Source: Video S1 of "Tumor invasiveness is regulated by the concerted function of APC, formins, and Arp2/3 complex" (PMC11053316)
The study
The authors use 3D cultures of human colorectal cancer cells, with genetic changes and drugs, to test what actin filaments nucleated by APC, formins and the Arp2/3 complex do in tumour cell invasion.

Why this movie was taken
It follows the cells after seeding in the plates used to make 3D tumour cultures, before any collagen is added. Left panel: LS174T cells stably expressing full-length wild-type APC (APC-WT). Right panel: LS174T cells stably expressing APC-m4, a mutant impaired in actin nucleation. Both lines also keep their endogenous APC. About 500 cells were seeded per well in U-bottom ultra-low attachment 96-well plates. The images are greyscale and look like transmitted light; no fluorescent marker is mentioned. Five z planes 50 µm apart were taken; how they were combined for the movie is not stated. One frame every 10 min for 16 h; the printed clock (h:min) runs from 00:00 to 16:00. Scale bar 100 µm.

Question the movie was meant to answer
How do the seeded cells arrange themselves over 16 h, and does this differ between APC-WT and APC-m4 cells?

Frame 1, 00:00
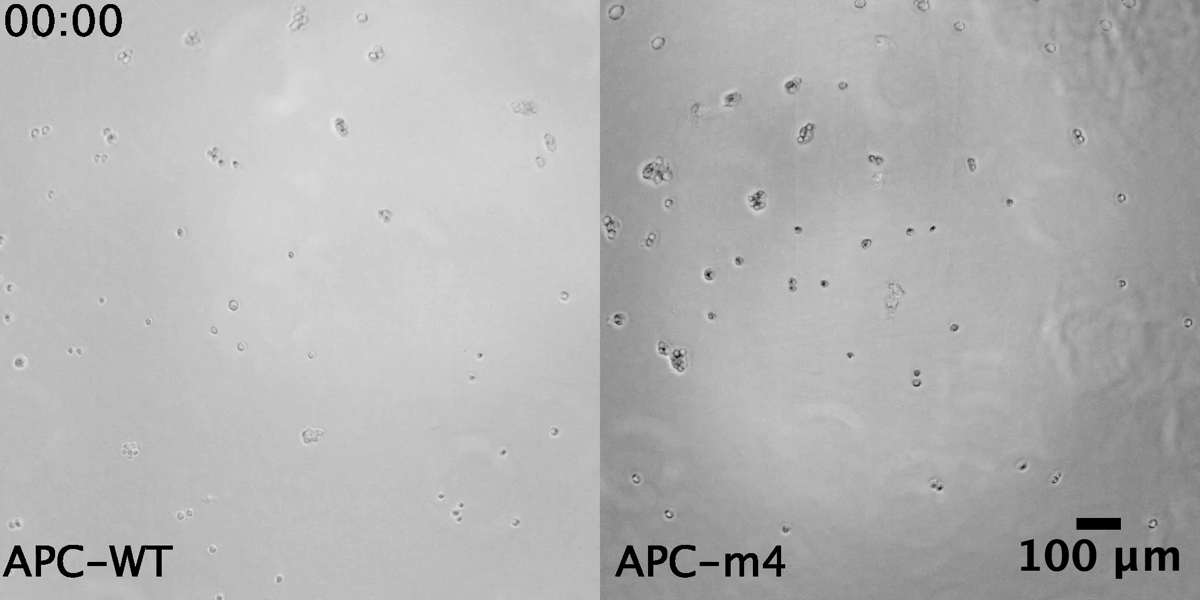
These are LS174T colorectal cancer cells that have just been seeded and have yet to build a tissue. The ultra-low attachment plastic denies them a substrate to spread on, and the U-shaped floor should let gravity bring them toward its lowest point. Once epithelial cells touch there, cadherins normally join neighbours, and cortical actin and myosin strengthen and compact those contacts into a spheroid; LS174T cells do carry E-cadherin at their membranes (PMC5370031). APC, best known for restraining β-catenin, also nucleates actin filaments through its C-terminal basic region. APC-m4 is impaired in that activity, so the comparison asks whether APC-nucleated actin affects how cells gather and cohere. Both lines keep endogenous APC, so m4 is not a simple loss of function; yet in other work its effects appear dominant, and colorectal monolayers expressing it have weaker junctional actin (PMC10148130), so an effect is possible despite the native protein.

At 00:00 both populations are dispersed. Most cells are rounded singles or pairs, roughly 15–20 µm across and with no obvious spreading, as expected for freshly detached cells without a substrate. A few small clumps of several cells are already present in both lines, more of them and larger in m4; they are probably left from incomplete dissociation or formed by early contact. Neither line has a central aggregate. The m4 clumps look darker, but uneven illumination and focus across the curved well make that an unreliable sign of tighter packing.

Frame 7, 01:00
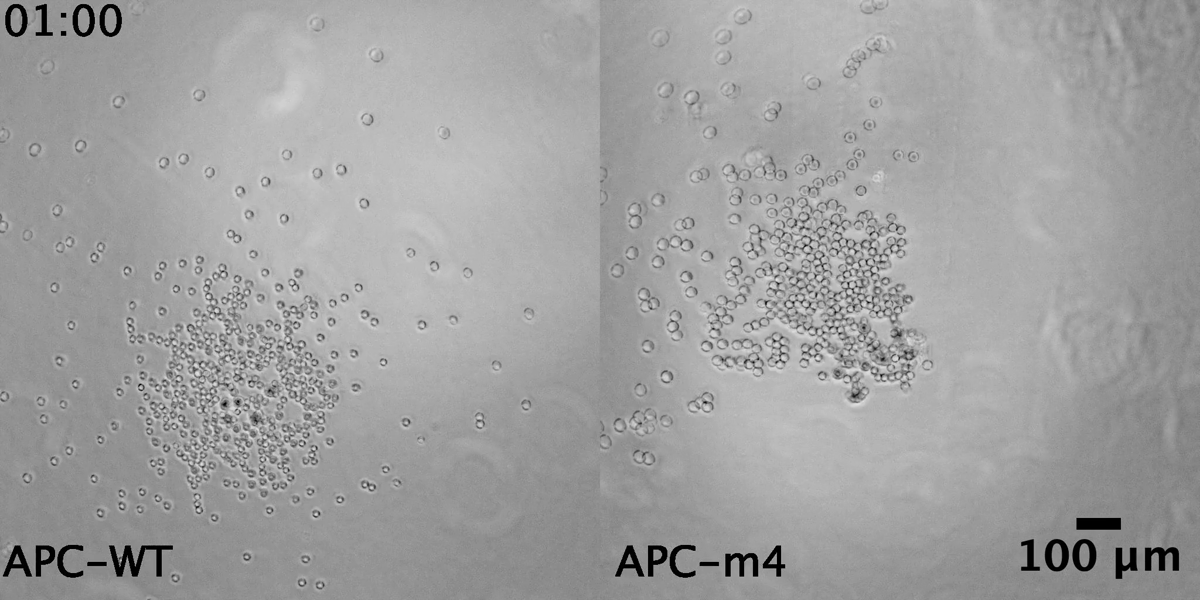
Gravity is gathering the cells at the bottom of the well in both lines. Within an hour each field goes from a few dozen scattered cells and clumps to a patch of hundreds, far too fast for division, so the sparse cells at 00:00 were only the first of the seeded population to arrive. Cells converge over hundreds of micrometres in tens of minutes, much faster than epithelial cells usually crawl and without visible spreading, so they are probably sinking and rolling down the curved floor. Clumps reach the collecting point early, as expected for heavier bodies, and singles and pairs fill in around them.

At 01:00 most cells are still round and individually outlined, and gaps remain, so the patches are crowded but not compacted. The WT patch is roughly circular and loose; the m4 patch is more irregular and locally denser, with strings of cells still joining. The m4 cells also bring in several multicellular clumps, one of which protrudes from the edge of the patch, and they settle against a pale fragment, probably debris, that already lay on the floor at 00:00. These, along with well shape, tilt or fluid flow, could explain the irregular outline, so it is not yet evidence of an APC effect.

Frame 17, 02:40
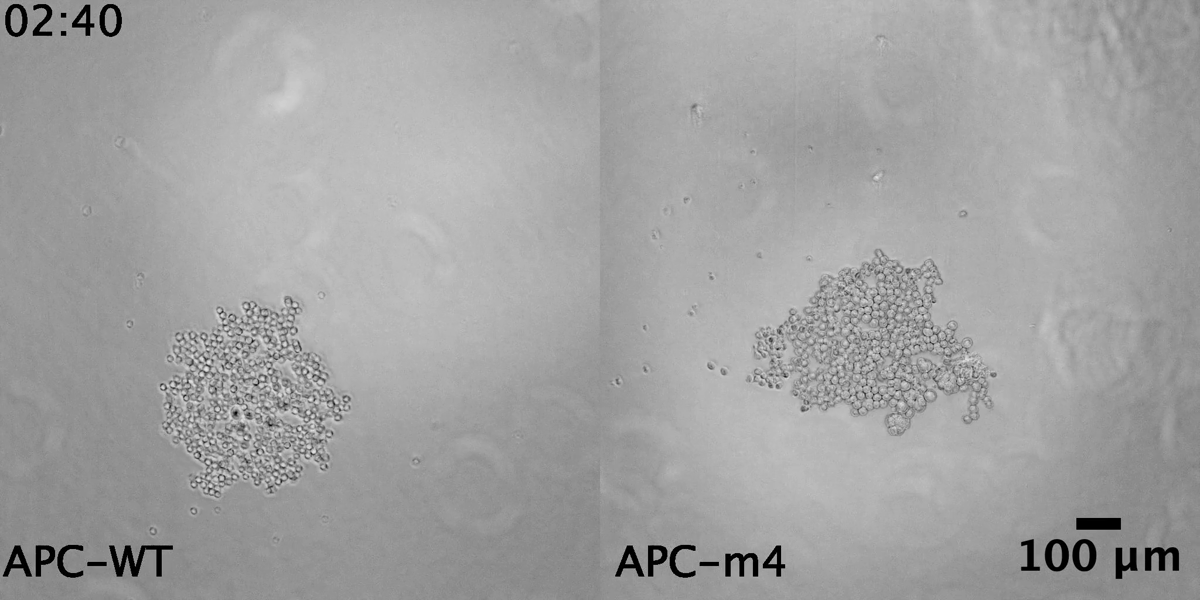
Gathering is ending and cohesion is beginning to take over. In both lines the remaining cells join the patch mostly by about 01:50 in WT and 02:10 in m4, where chains and small groups are drawn in from one side. After that, the surroundings are nearly empty and the patches change slowly.

Neighbours now seem to hold one another. Cell groups projecting from the edges keep their shape, and gaps persist inside the WT patch although gravity should help loose round cells roll in to fill them. Early cadherin contacts probably resist that rearrangement, though friction and crowding could contribute. The m4 patch closes several gaps and packs more continuously, but a focus shift at 02:40 exaggerates how merged its cells look.

Most cells remain individually outlined, so these are cohesive sheets or shallow piles, not compacted spheroids. WT is rounder and m4 broader and lopsided, largely inherited from how cells arrived; both lines can evidently aggregate.

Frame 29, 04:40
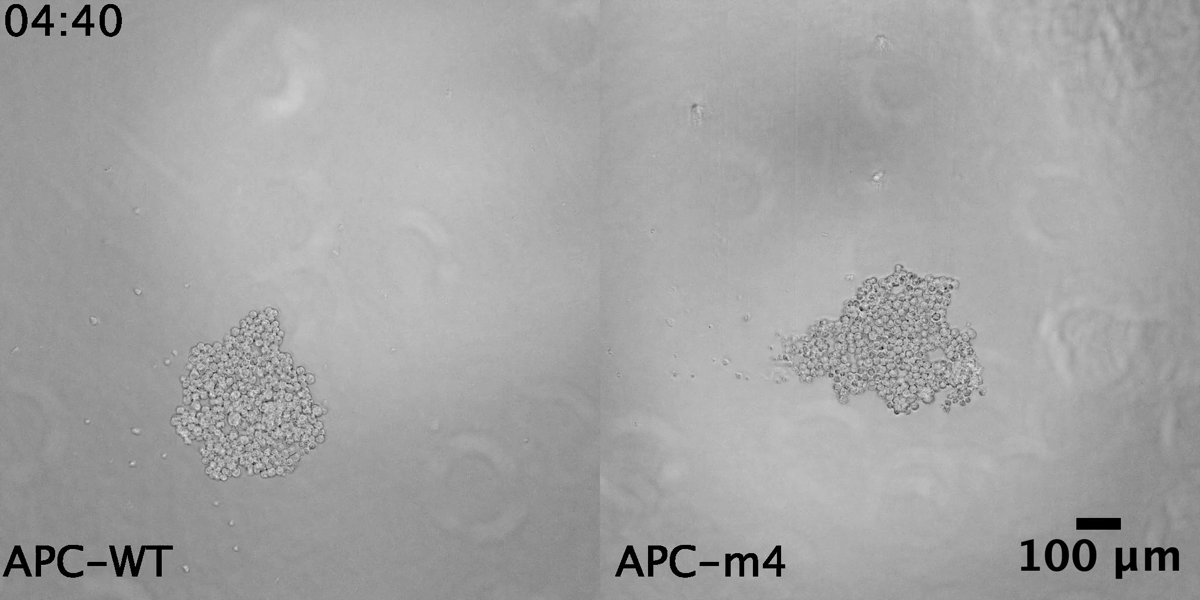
Both aggregates are now compacting, as their cells draw closer together rather than new cells arriving. Each patch loses roughly 15–20% of its width and height in two hours, about 30% of its footprint, with few cells joining and no obvious loss of cells. WT cells close their internal gaps gradually: several are still open at 04:00 and nearly all are gone by 04:40. A focus change at 03:40 makes the patch look suddenly filled, so it should not be read as abrupt closure. In m4, the porous side facing the stragglers fills by about 04:00, while a gap on the opposite side closes more slowly.

This gradual, patch-wide shrinkage suggests that cells are enlarging their contacts, probably through cadherin adhesion and actomyosin tension, and pulling linked neighbours inward. Some cells may also be climbing over others; gravity could assist, and this view cannot measure thickness.

WT has caught up with m4's earlier tighter packing, and both shrink by similar proportions, so impaired nucleation by APC-m4 does not visibly block early compaction. WT keeps one blunt projection and m4 its tapered, irregular outline; cells remain individually outlined, so neither is yet a smooth spheroid.

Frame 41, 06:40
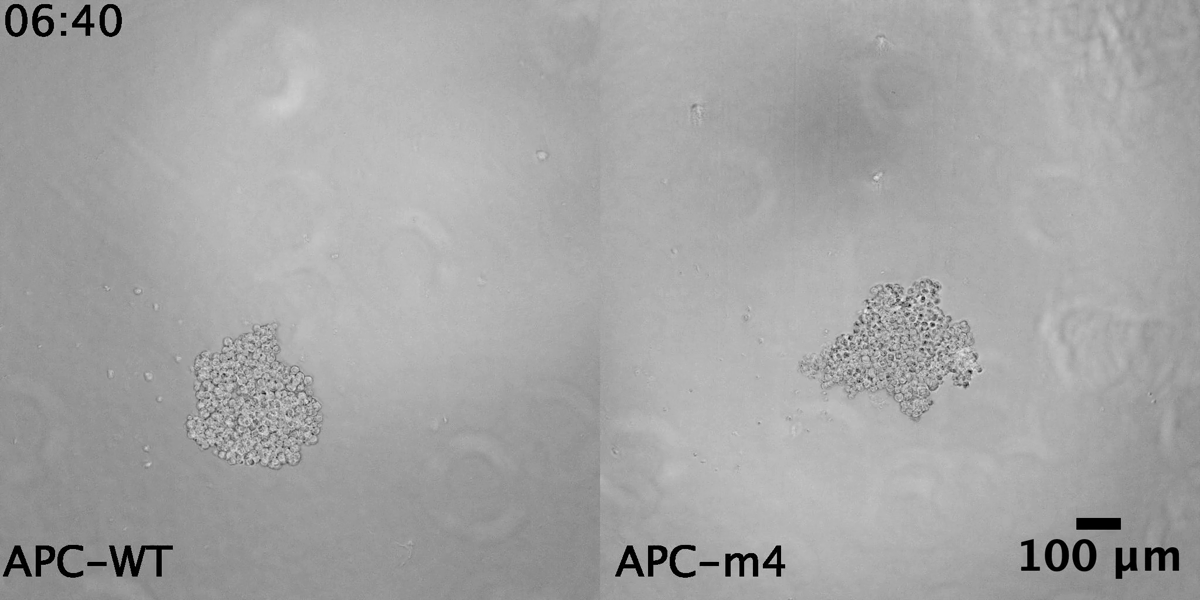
Both aggregates are still compacting, but more slowly than before, and their outlines are starting to differ. The WT patch contracts from about 350 × 385 µm to 310 × 325 µm. Its blunt projection shortens into a small pointed shoulder, leaving a more compact outline. That fits linked cells pulling inward and reducing exposed edge, probably through cadherin adhesion and cortical actomyosin tension.

The m4 patch narrows by a similar proportion, mainly as its tapered tail, at the end where the last stragglers joined, draws in, but it loses little height. It contracts unevenly: from about 05:40 a notch opens between two groups along one edge. The group projecting from the opposite edge is not new; it grows out around a rounded clump that arrived with the first cells and has sat at that edge since, now partly absorbed. An early clump whose cells already hold one another would resist merging, and late arrivals have had less time to build contacts, so arrival history is the simpler explanation for the uneven outline. Weaker APC-driven actin assembly could contribute.

Bright and dark m4 cells may be overlapping or out of focus, and do not establish death. Cells in both lines remain individually outlined.

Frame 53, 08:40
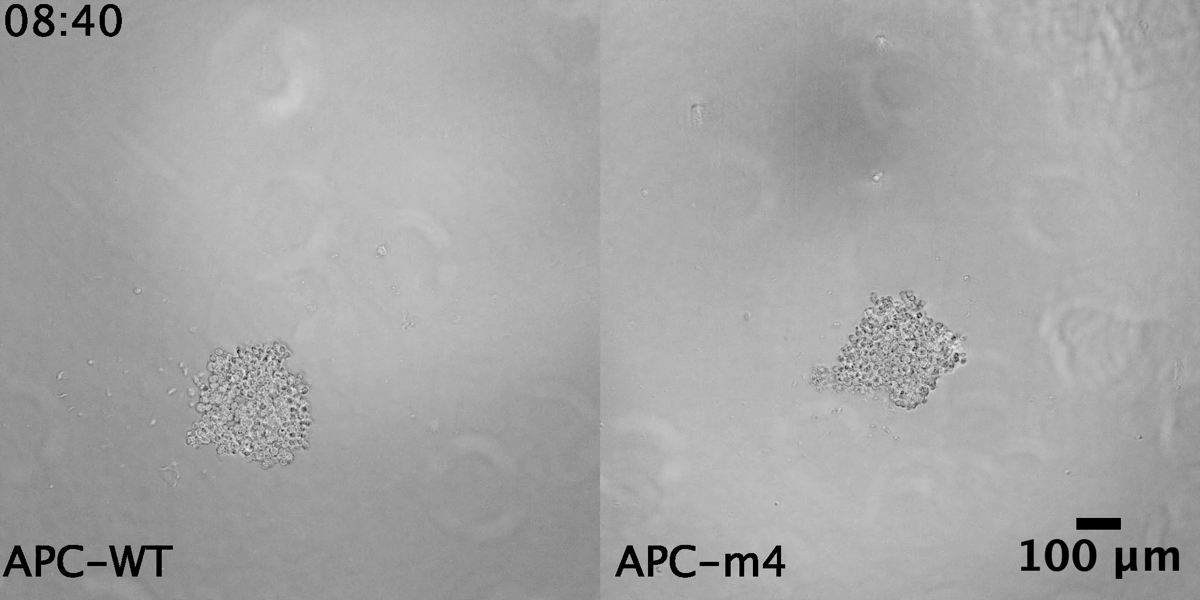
Both aggregates keep compacting, and m4 now draws in the edges that had lagged. WT shrinks from about 310 × 325 to 280 × 285 µm, and m4 from about 410 × 320 to 350 × 275 µm. The m4 aggregate contracts somewhat more, losing about a quarter of its footprint against about 15% in WT, so its cells pull at least as effectively in this interval. The WT cells draw in their pointed shoulder from about 07:50 to 08:40, broadening it into a ledge with a small corner, while a blunt group persists on the opposite edge. In m4, the notch becomes shallower and the side projections shorten, leaving a more compact main body. This argues against m4 clusters tightening without pulling on one another, and favours inherited shape for much of the earlier irregularity.

A small, loose m4 group remains at the tail, joined by a narrow neck; its cells may be less firmly attached or simply out of focus. Central cells are harder to separate in both lines, probably because contacts are broadening and cells are stacking, though focus could contribute. Both edges remain bumpy, so neither aggregate is yet a smooth spheroid.

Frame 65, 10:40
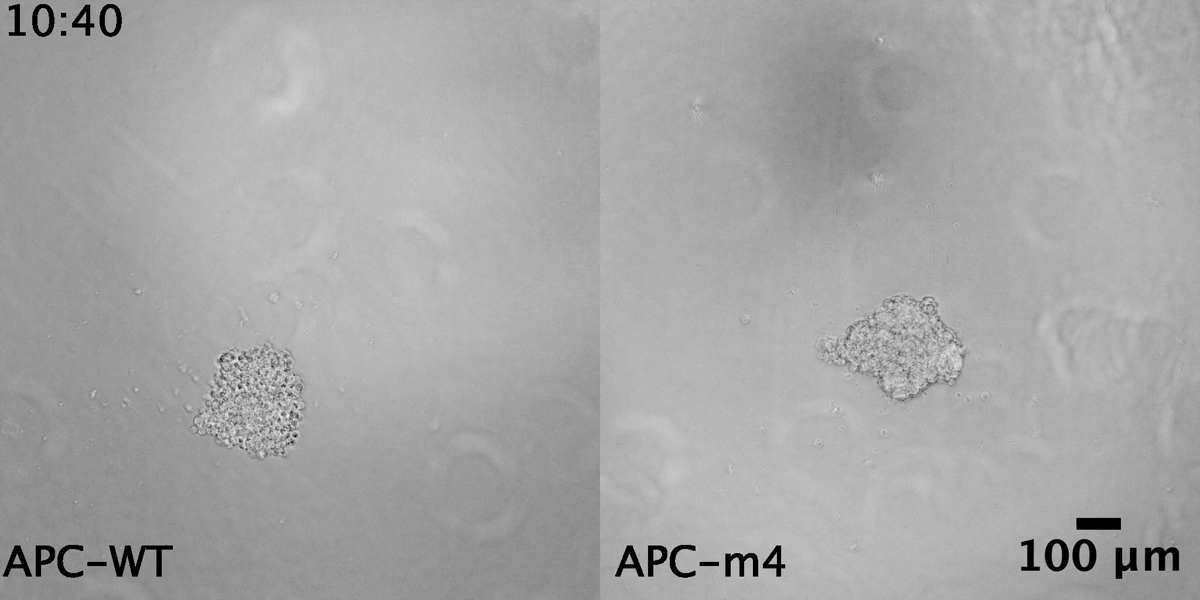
Both aggregates are still compacting, but m4 now contracts less evenly, and less overall. WT goes from about 280 × 285 to 255 × 260 µm as its cells draw in the small corner left from the old shoulder, while the blunt group on the opposite edge narrows to a point. The m4 aggregate loses height, about 275 to 235 µm, but only about 5% of its length, because the tail persists; its footprint falls by roughly 10%, against about 20% in WT.

The tail cells stay attached and shift slightly inward, which favours genuine adhesion over loosely resting cells. A narrow neck has few contacts through which to transmit tension, so it probably retracts slowly whatever APC is doing; a contribution from weaker actin nucleation cannot be excluded.

The apparent fusion of m4 cells at 10:40 is mostly a focus change, since it appears within a single 10-minute step: at 10:30 the same cells are individually outlined. The m4 outline keeps its lobes, so there is no sudden rounding up to match.

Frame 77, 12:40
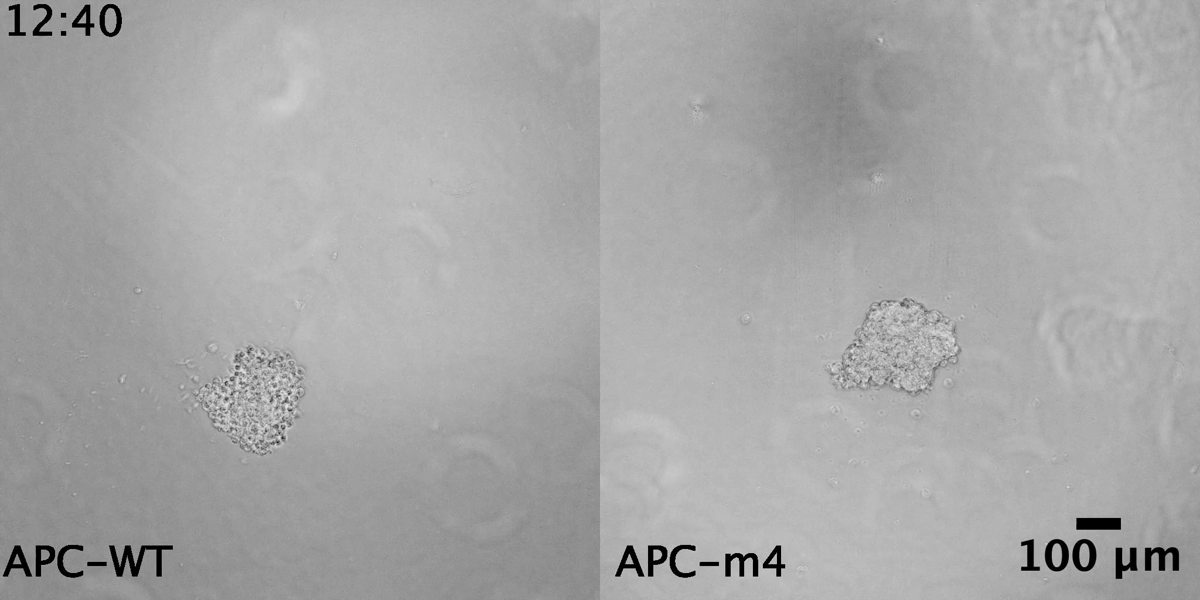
Both aggregates are compacting slowly, each losing roughly a tenth of its footprint or less, and both are now turning as single bodies. The WT aggregate turns by about 20°, mostly between 10:40 and 11:40, and m4 by about 25° the other way over the whole interval. Whole aggregates carrying their inner cells and edge features round together must be well linked; loose piles would shear. They rest on a non-adhesive floor, so rolling or small currents probably turn them, though the cells could contribute; the opposite directions argue against a shared movement of the plate.

WT contracts from about 255 × 260 to 240 × 245 µm. The pointed WT group appears to shift along the edge mainly because the aggregate turns. The m4 aggregate goes from about 330 × 235 to 295 × 215 µm. Its tail is likewise carried round by the turn, but it also changes in itself: it shortens, mostly by about 12:00, while its narrow neck gives way to a broad-based corner. More contacts across the neck could transmit more tension, but shortening and broadening happen together, so the movie does not show which drives which. Impaired nucleation by APC-m4 does not prevent this retraction.

At 10:50 and 11:20 brief focus changes show m4 cells individually outlined, as in WT, so their smoother look is not evidence of tighter fusion. Neither aggregate is a smooth spheroid yet.

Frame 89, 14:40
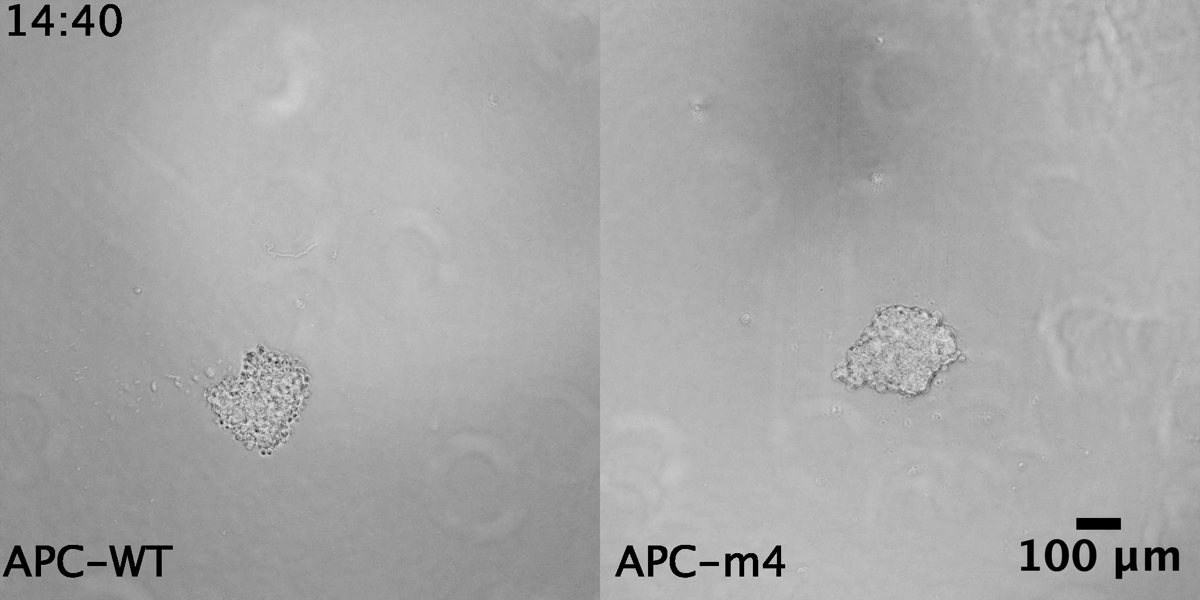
Compaction has nearly stalled in both lines. WT loses about 4% of its footprint and m4 slightly under 10%, after much larger losses in earlier intervals. The cells are probably now packed closely enough that their resistance to deformation balances adhesion and cortical tension. Continued thickening or cell growth could also mask some contraction, since this view does not measure depth.

The remaining activity is local. WT cells keep a pointed side group and a shallow concavity beside it, so their aggregate has an angular outline and has not rounded like a fluid drop. In m4, the tail corner barely retracts, while cells along the adjoining edge form a more even margin, and the whole aggregate rocks by several degrees one way and back. Two round m4 cells sit at the opposite edge throughout, and from about 14:00 one of them stands further out; it may be weakly attached, rounding for division or starting to be shed. Small round cells also hang from the WT edge, so this is not particular to m4.

Both lines slow together while still irregular, so this interval reveals no clear effect of APC-m4 on compaction.

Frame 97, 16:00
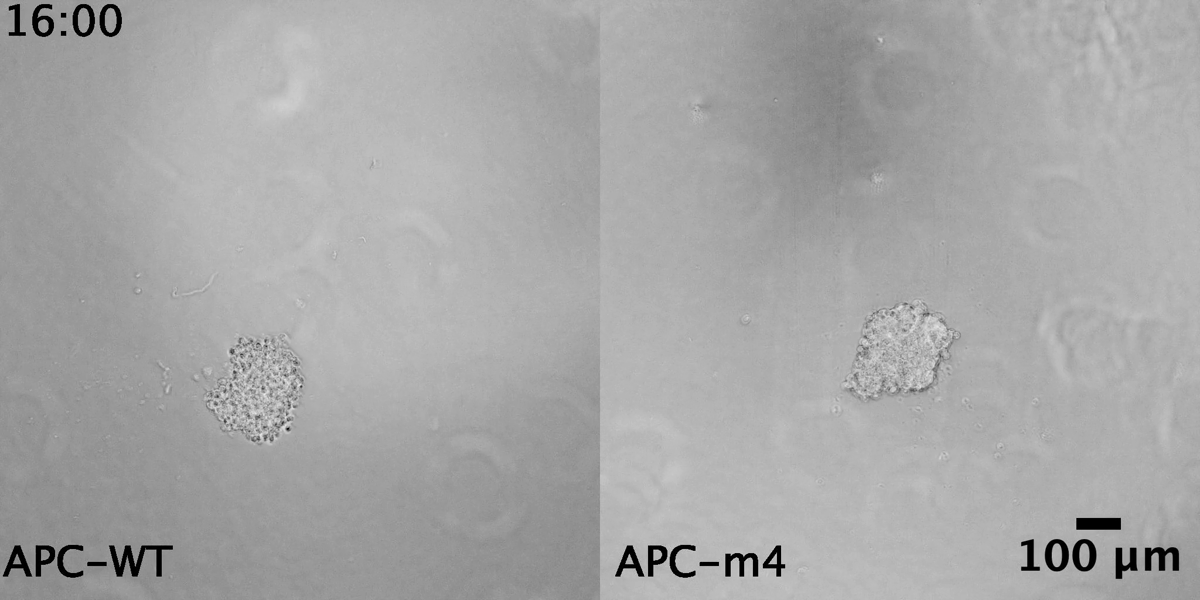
Both aggregates are now turning more than compacting: WT turns by roughly 15–20° between 14:40 and 15:20, and m4 by about 25° between 15:10 and 16:00, with only a few per cent of footprint lost. Edge features and inner cells travel round together, so by now each aggregate moves as one cohesive body on the non-adhesive floor. The turn accounts for much of the apparent change in m4, which looks shorter and taller as its long axis swings. Its longest span still falls by about 7%, so the m4 cells do pull the tail corner inward. The WT point becomes blunter, but the concavity beside it is carried round and persists.

The protruding m4 cells stay attached through 16:00. Hours without visible separation or splitting make weak attachment likelier than shedding or mitotic rounding, and round cells also sit at the WT edge.

By 16 h, each line has built one cohesive, bumpy aggregate through gathering, contact and slow compaction. The m4 cells retract their tail later, but they started more irregular, and this is one aggregate per line. Impaired nucleation by APC-m4 therefore does not visibly prevent assembly, with endogenous APC present; invasion is not tested here.

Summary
Non-adhesive plastic and a curved floor gather loose tumour cells, and the cells then hold together and compact by pulling on one another. Both lines start dispersed at 00:00 and collect within about an hour, probably by sinking and rolling, since they move too fast for epithelial crawling. By 02:40 arrivals have nearly ended, and cells form loose, cohesive patches about 450 µm across in WT and 570 × 430 µm in m4. From then to about 12:40 the cells close gaps and draw in projections, steadily at first and then more slowly. From about 10:40 both aggregates also turn at times as single bodies, by some 20° or more, which shows how well their cells are linked. By 16:00 they measure about 230 × 255 µm (WT) and 265 × 230 µm (m4), roughly 30% of their 02:40 footprint. With no obvious cell loss, they have probably thickened as well as tightened. Cadherin adhesion and actomyosin tension are the likely drivers, but neither is visualised; in other lines, blocking E-cadherin or actin polymerisation disrupts spheroid formation (PMC6361217). The m4 tail retracts late, and both aggregates end bumpy and not fully round.

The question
Cells of both lines gather into a single patch and compact it into one cohesive, irregular aggregate. The movie shows this clearly: compare 00:00, 02:40, 08:40 and 16:00. It answers the comparison only partly. Gathering and overall compaction look similar in timing and extent; neither line is consistently faster. The m4 aggregate stays more lopsided and keeps its tail longer (08:40, 12:40), but it was already broader and uneven at 02:40, with early clumps, a debris-like fragment and late stragglers built into its edges, so inherited shape explains this as well as APC-m4 does. Endogenous APC could mask an effect, but APC-m4 appears to act dominantly in other work and weakens junctional actin in colorectal monolayers (PMC10148130), so similar assembly here is informative. With one aggregate per line and no depth measurement, the movie shows that APC-m4 does not prevent assembly; it cannot exclude a modest effect. It does not test invasion.

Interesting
1. Compaction nearly stalls by about 14:40 while outlines remain angular, and the aggregates turn with those outlines largely intact. The cells may have jammed, behaving more like a solid than a fluid drop. Moderately sure of the stall and the turning, unsure of the cause. Nuclear tracking would separate neighbour exchange from rotation; myosin inhibition and aggregate-fusion assays would test tension and fluidity.

2. The m4 tail shortens as its narrow neck broadens (about 10:00 to 12:00), then changes little until about 15:20. The number of contacts may limit how tension spreads, but a broad base was not enough to keep the tail retracting, so this is a guess. Matched irregular aggregates of both lines, with laser cuts across necks, would separate geometry from APC.

3. At 12:40 and 16:00 m4 cells look more merged than WT cells, which remain individually outlined. This could mean broader contacts or altered cortical actin, but focus is the likelier cause, since m4 cells looked separate at 10:50 and 11:20, between merged-looking frames. Confidence is low. E-cadherin and F-actin imaging in confocal stacks of many aggregates, at matched depth, would decide.

